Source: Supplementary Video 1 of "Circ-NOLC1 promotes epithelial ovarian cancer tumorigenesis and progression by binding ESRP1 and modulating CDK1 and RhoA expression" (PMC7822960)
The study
The authors raise or lower the level of circ-NOLC1 in human ovarian cancer cell lines and test proliferation, colony formation, apoptosis, migration and invasion, together with tumour growth in mice and possible protein partners of the RNA.

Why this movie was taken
It is the negative control (sh-NC, control short hairpin RNA) of a scratch migration assay in A2780 human ovarian cancer cells; a companion movie shows A2780 cells expressing an shRNA against circ-NOLC1. Cells were plated at 40,000 per well in a 96-well clear-bottom plate, scratched with an AutoScratch tool, rinsed three times with PBS and given serum-free medium, then imaged at 37 °C and 5% CO2 in a Cytation 5 reader. Single greyscale panel; no fluorescent marker is mentioned. One image every 30 min; the printed clock (h:min:s) runs from 0:00:00 to 42:00:01. Scale bar 1000 µm.

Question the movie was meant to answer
How do control A2780 cells behave at the edges of a scratch and within it over time, as a reference for the circ-NOLC1 shRNA cells?

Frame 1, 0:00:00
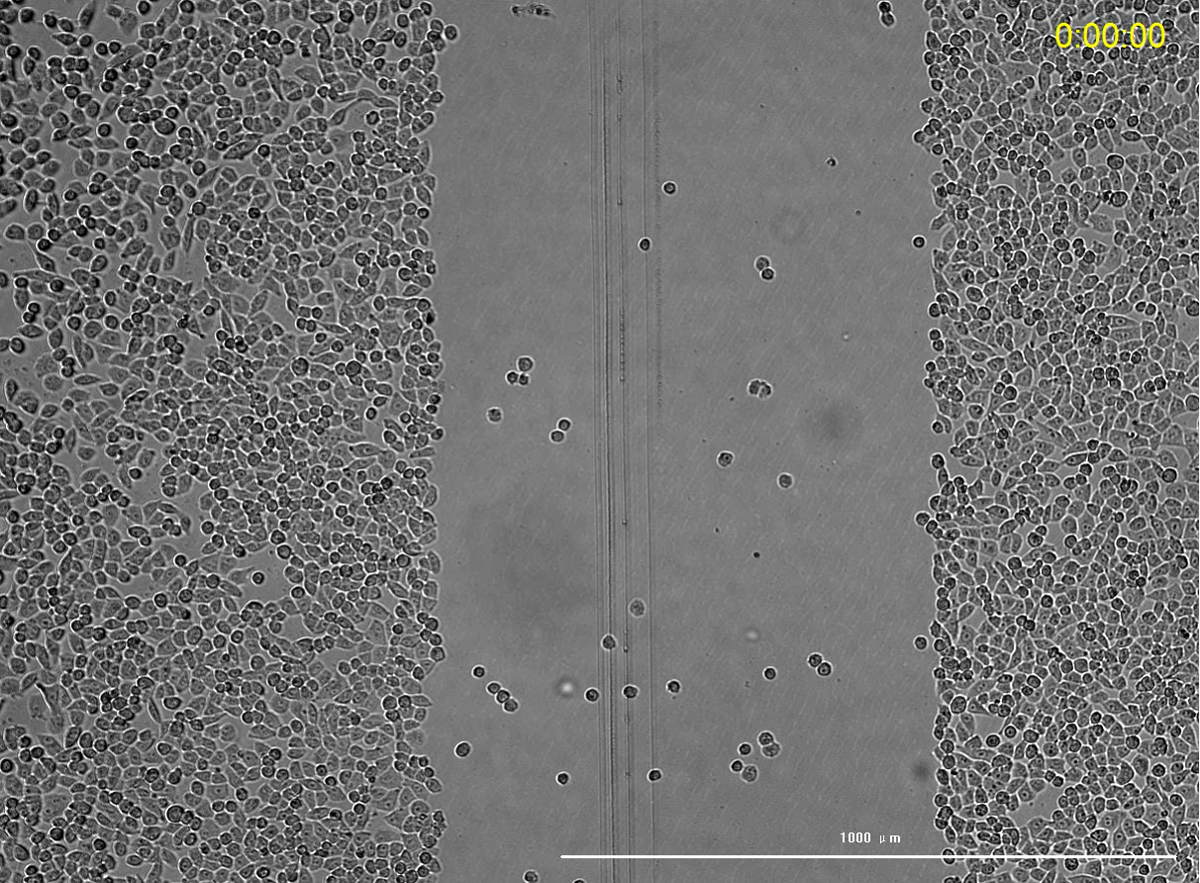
A2780 ovarian cancer cells form two dense, adherent sheets on either side of a strip that the scratch tool has just cleared, roughly 0.8 mm wide by the scale bar. In such assays, cells at the margin lose neighbours on one side, extend actin-driven lamellipodia into the free space, grip the substrate through integrins and pull forward with actomyosin, while the cells behind follow or fill in. A2780 cells are generally described as loosely cohesive, so they may advance partly as individuals. Division can also fill the gap; serum-free medium should limit it but may not abolish it. The sh-NC cells keep their normal circ-NOLC1 level, so they set the baseline for the knockdown.

At this moment the cells have not yet responded. Both margins are nearly straight, and their cells are mostly compact or rounded, with no obvious lamellipodia. Behind them, polygonal and spindle-shaped cells are packed closely, with small open patches, especially deep in the left sheet, so this is not a perfectly sealed monolayer. Many round, refractile cells sit among them, which could be mitotic, poorly spread or dying. The few dozen round cells in the gap are probably survivors of scratching and rinsing; whether they are alive and can reattach remains open.

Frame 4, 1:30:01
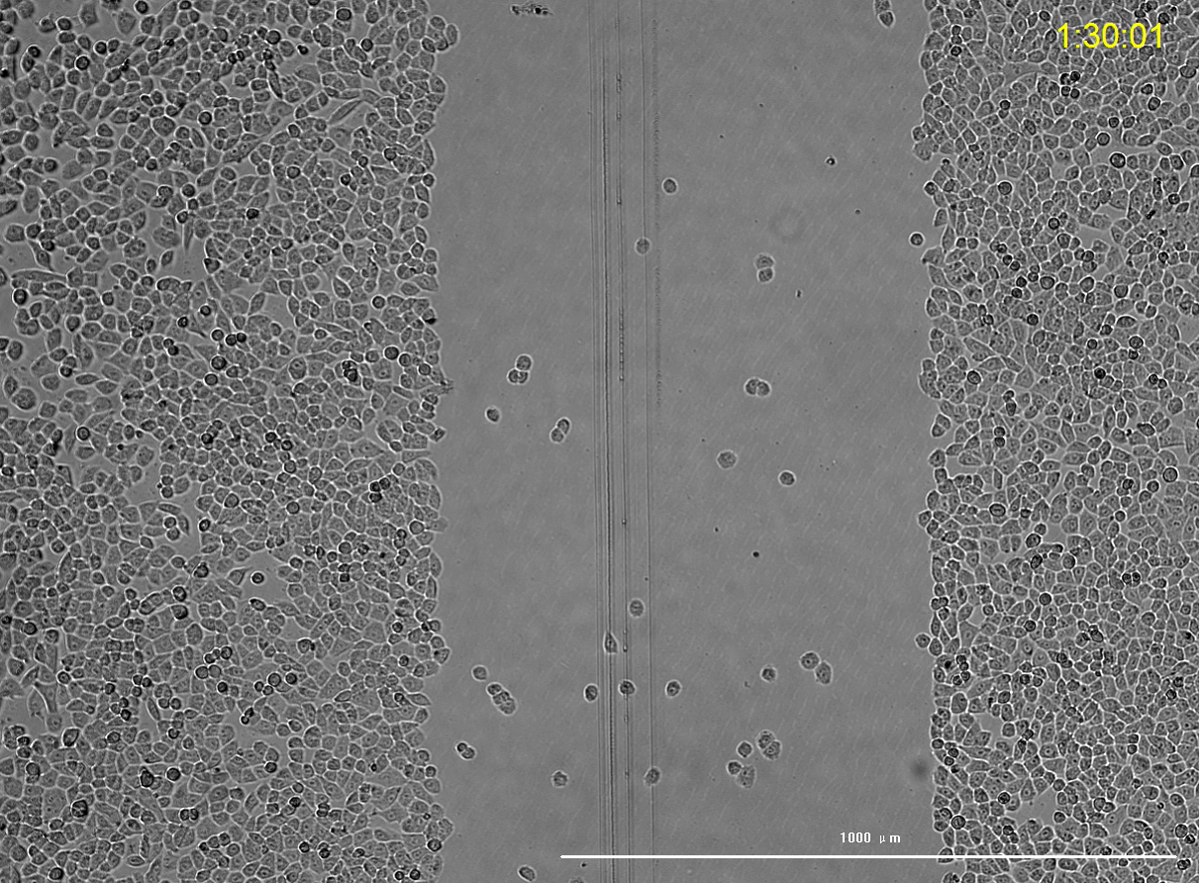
The A2780 cells are re-spreading rather than migrating. Many that were rounded in the sheets have flattened into polygons with visible borders and nucleoli, mostly within the first half hour, and the open patches in the left sheet have shrunk. A focus shift adds to the flatter look, but the changed outlines suggest real spreading. Handling, cooling and PBS rinses probably made the cells contract; back in warm medium, integrin adhesions and cortical actin can re-form. Round cells persist in both sheets, and which are mitotic or dying is still unclear.

The wound margins have barely advanced: edge cells bulge slightly into the gap, without long protrusions, so polarisation toward the free space is at most beginning.

The gap cells now look at least partly alive. They keep their positions, implying attachment, and several become angular or broader. One near the lower left margin has been replaced by two small adjoining bodies, probably daughters of a division, though fragmentation is possible.

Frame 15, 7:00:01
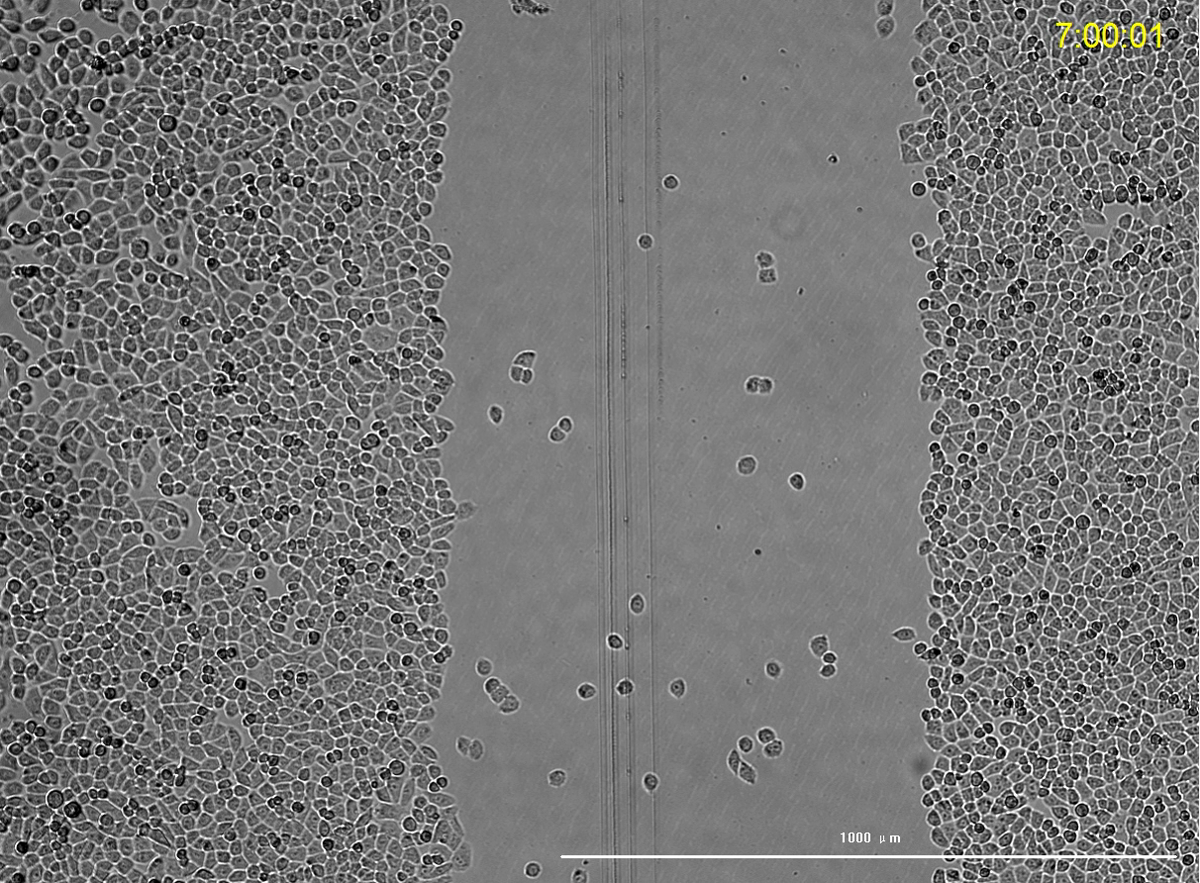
The A2780 sheets are filling in from within more than they are invading the wound. Their small internal openings are shrinking, and several in the right sheet have nearly sealed, while cells look smaller and more tightly packed, with many round, refractile cells in pairs or clusters. Continued division despite serum withdrawal could explain this, along with cells shifting into nearby space; some round cells may be dying, and focus changes exaggerate the contrast.

Both margins have advanced only slightly, by about a cell width or less in most places. A few edge cells have flattened into the gap, and one spindle-shaped cell sits just ahead of the lower right margin, so the response is patchy, with no coordinated front or obvious leader-cell fingers.

The paired bodies near the lower left margin have both spread, which favours daughters over fragments. Across the gap, a pair has become three bodies, probably through another division. Most isolated cells drift little, though one has crawled roughly 30 µm: they are attached and viable, but poorly motile.

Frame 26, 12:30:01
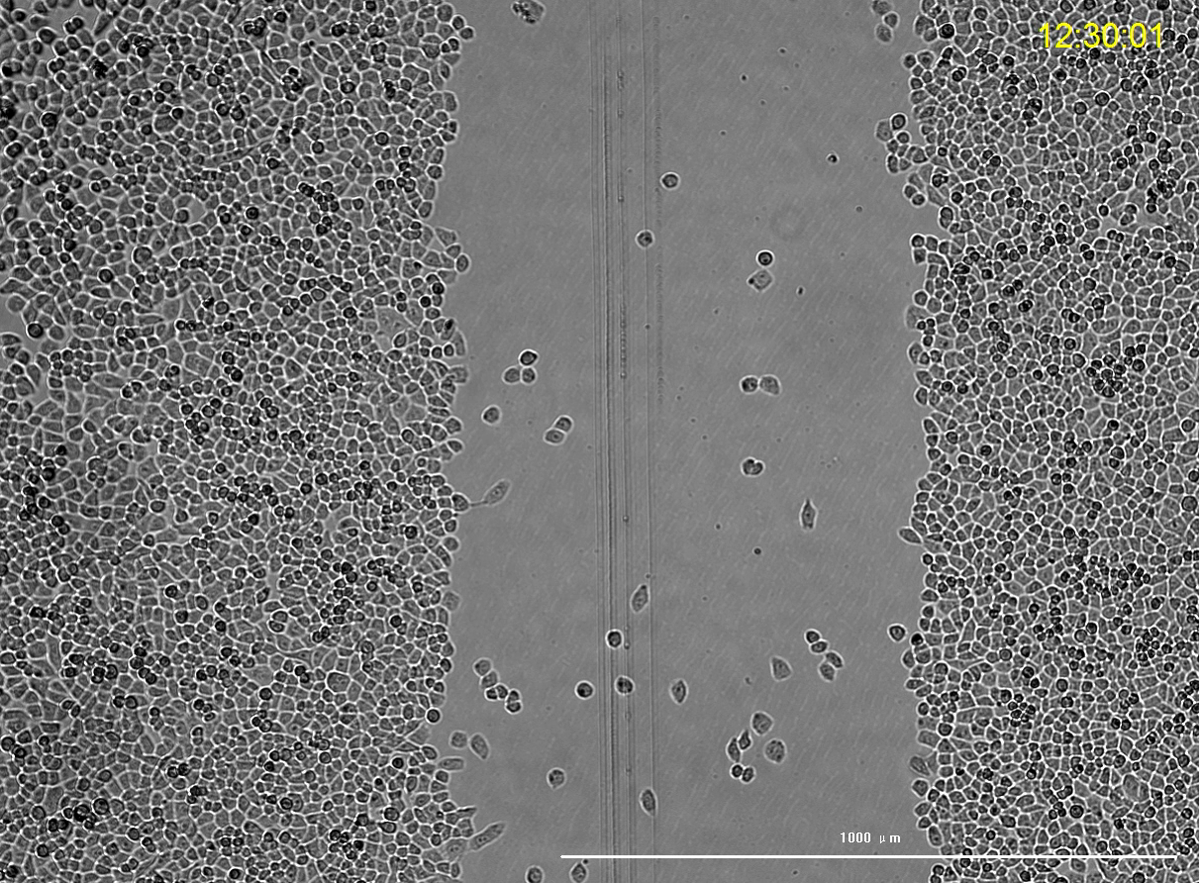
Proliferation and packing still outpace wound invasion, but a few A2780 cells are now polarising and migrating singly. The sheets have closed most internal openings, including the largest mid-left one, which persisted until about 10:30, and their cells are smaller and more crowded. Both margins have moved only some 10–20 µm, probably as much by crowding from behind as by active crawling.

At the mid-left margin, a flattened edge cell has crawled about 50 µm outward, dragging a thin tail still attached to the sheet. This suggests front-led traction with slow rear release, and weak cohesion that lets it leave without followers. A spindle cell lower on that margin is also moving out. Within the gap, a rounded cell elongated and travelled some 55 µm, about 10 µm/h, so "poorly motile" no longer fits every survivor.

Division probably continues there despite serum withdrawal: one single cell is now two-lobed, consistent with cytokinesis, and the lower clusters contain more bodies. The spindle cell off the right margin has rounded, perhaps for mitosis.

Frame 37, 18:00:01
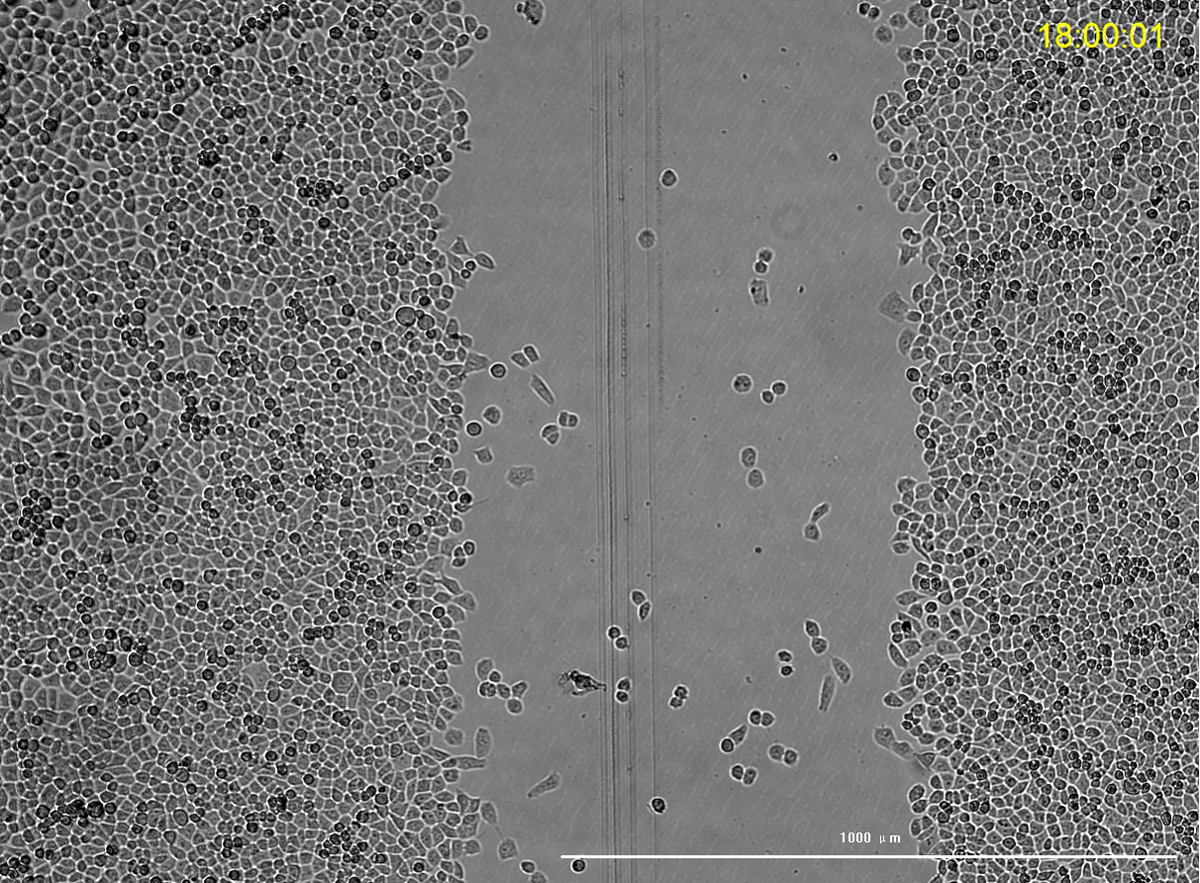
Division is now clearly populating the gap, while crawling and crowding add slow, uneven invasion at the margins. At least five isolated A2780 cells have become pairs; the mid-right spindle cell shows the sequence, rounding by 14:30, splitting within about half an hour, and its daughters then re-elongating. The two-lobed body noted earlier has resolved into two cells, confirming cytokinesis. Serum withdrawal therefore has not stopped the cycle over this time, perhaps because of internal growth drive or autocrine signals.

The cell that left the mid-left margin has crawled some 40 µm farther and flattened; a thin thread remains at the margin, suggesting that its rear has released. Other cells have detached beside it, and both margins are more ragged. The right margin has advanced roughly 20–50 µm in places, with flattened cells protruding, probably through crowding plus local lamellipodial spreading.

A ragged body with long filaments covers one round gap cell from 17:00. It appeared within half an hour and the cell still shows beneath it, so settled fibrous debris fits better than death. A low mid-gap cell rounded by 14:30, stayed spherical until 17:00, became lobed at 17:30 with a small body beside it, and is one round cell again now. That suggests a prolonged mitosis with failed cytokinesis, although blebbing before death could look similar.

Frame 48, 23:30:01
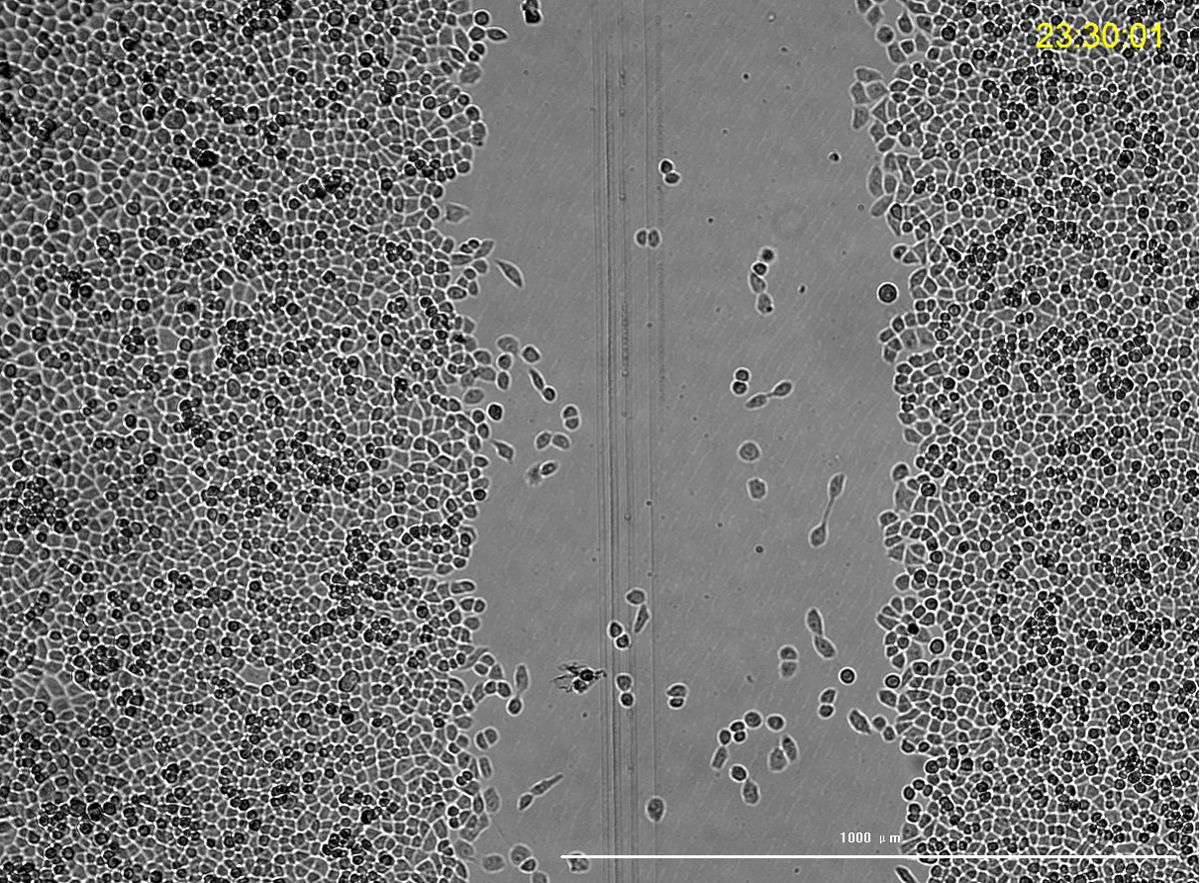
Control A2780 cells keep multiplying in the gap, and their daughters disperse without rejoining the sheets. Two single cells in the upper gap have become pairs, and the flattened cell just below them rounded by 20:00, then split into bodies that are re-spreading. Near the lower left margin, an elongated cell divided by 22:30 without rounding fully: its process toward the gap stayed extended, and the daughters re-elongated along the same axis, still joined. Sisters separate slowly: one pair off the right margin has stretched to about 90 µm between cell bodies, joined by a thin strand, probably a persistent intercellular bridge or retraction tail under opposing traction.

At the upper left margin, an edge cell has detached as a spindle and crawled roughly 45 µm. Both margins advanced by about 20–25 µm on average, unevenly and without a coherent front. A broad edge cell on the right became a large sphere within the last half hour, probably entering mitosis.

The low mid-gap cell that was lobed at 17:30 has re-flattened as one cell, which argues against death and favours mitotic slippage or failed cytokinesis. The sheets remain crowded; their clustered round cells could be mitotic, squeezed upward or dying.

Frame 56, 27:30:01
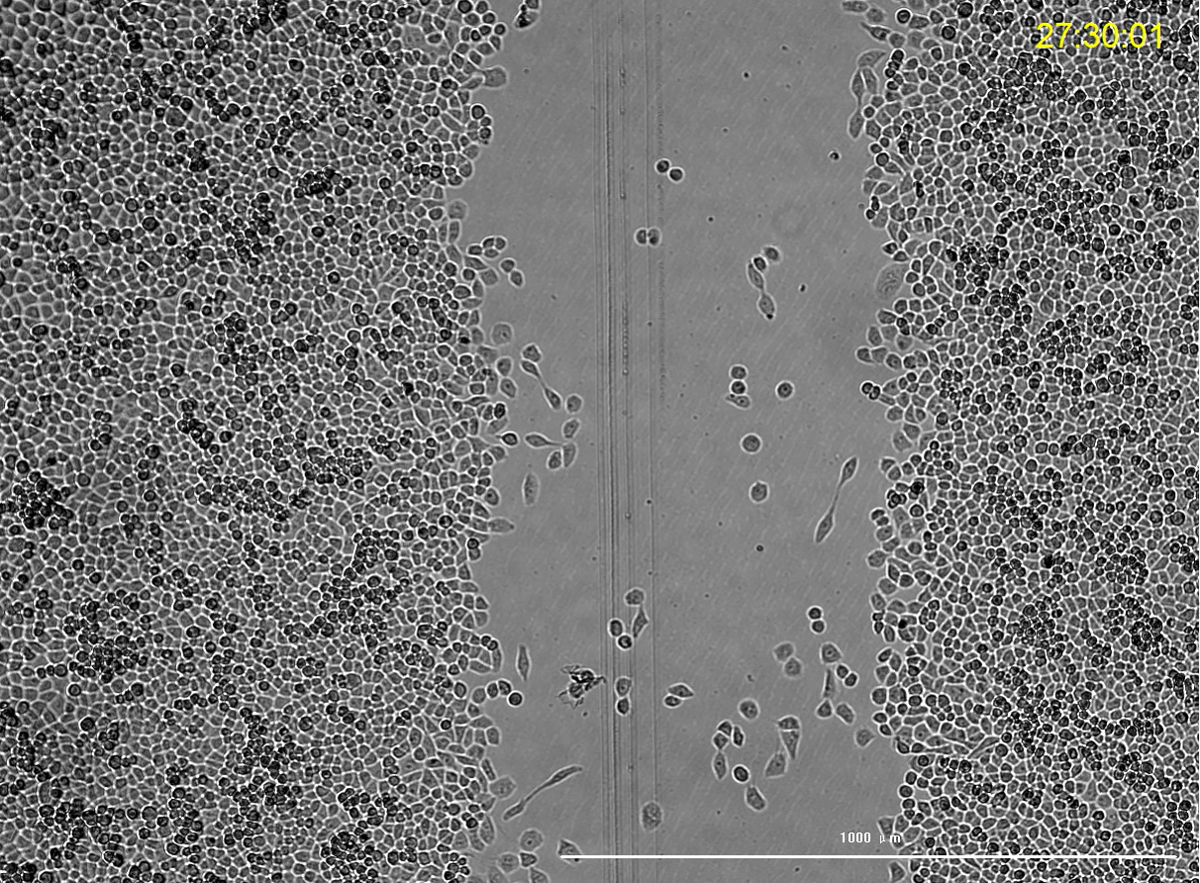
Control A2780 cells keep populating the wound through division and loosely coupled crawling. The upper-left spindle that left the sheet rounded by 25:30 and is now a pair, so a cell can migrate, retract for mitosis and divide outside the sheet. A round cell off the lower right margin has also become two.

Sister separation varies. The long-stretched right-hand pair still shares its strand after four hours, with its bodies now about 100 µm apart, whereas a shorter linked pair in mid-gap had come apart by 25:00. The lower-left sisters born at 22:30 also pull apart while linked: each has its own body, a thin strand runs between them, and together they span roughly 150 µm. Opposing traction probably helps break such links.

The large right-margin sphere did not visibly divide: it re-flattened by 24:30 as one broad cell, so transient rounding, mitotic slippage or failed cytokinesis fits better than normal mitosis.

Both margins gain about 20 µm, patchily; near 5 µm/h, this is roughly twice their pace in the first 12 h. Round-cell clusters in the sheets look denser, suggesting piling up, though focus changes contribute and death is not excluded.

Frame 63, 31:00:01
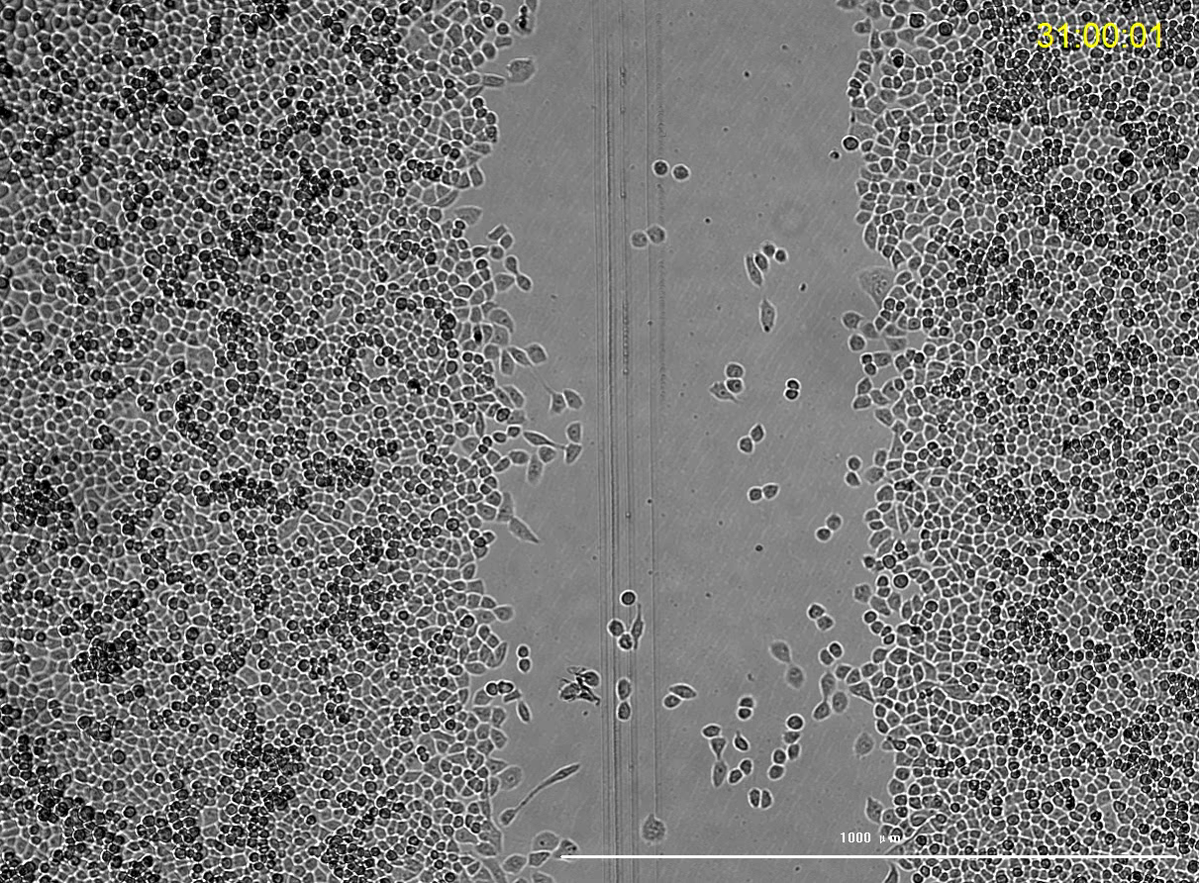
Control A2780 cells are dividing widely in the gap while both margins advance steadily, so proliferation and edge advance contribute together to colonisation. Three single mid-gap cells each became a pair, the first by about 28:00 and the last by 31:00; that last cell was itself born at about 17:30, a cycle of some 13.5 h. A spindle just off the lower left margin rounded and split by 30:00, and several lower-right cells also appear to have divided.

The long-stretched right-hand sisters lost their strand as both rounded by 29:30, and both split by 30:00. They were born together at about 15:00, so their cycle took roughly 15 h, and their synchrony probably reflects shared inheritance of cell-cycle state. Mitotic rounding may have helped end the link.

Both margins gained about 20 µm, near 6 µm/h and with a ragged outline; the broad right-hand edge cell remains flattened and spreads farther outward. Round-cell clusters persist in both sheets, consistent with crowding, but their viability is unclear.

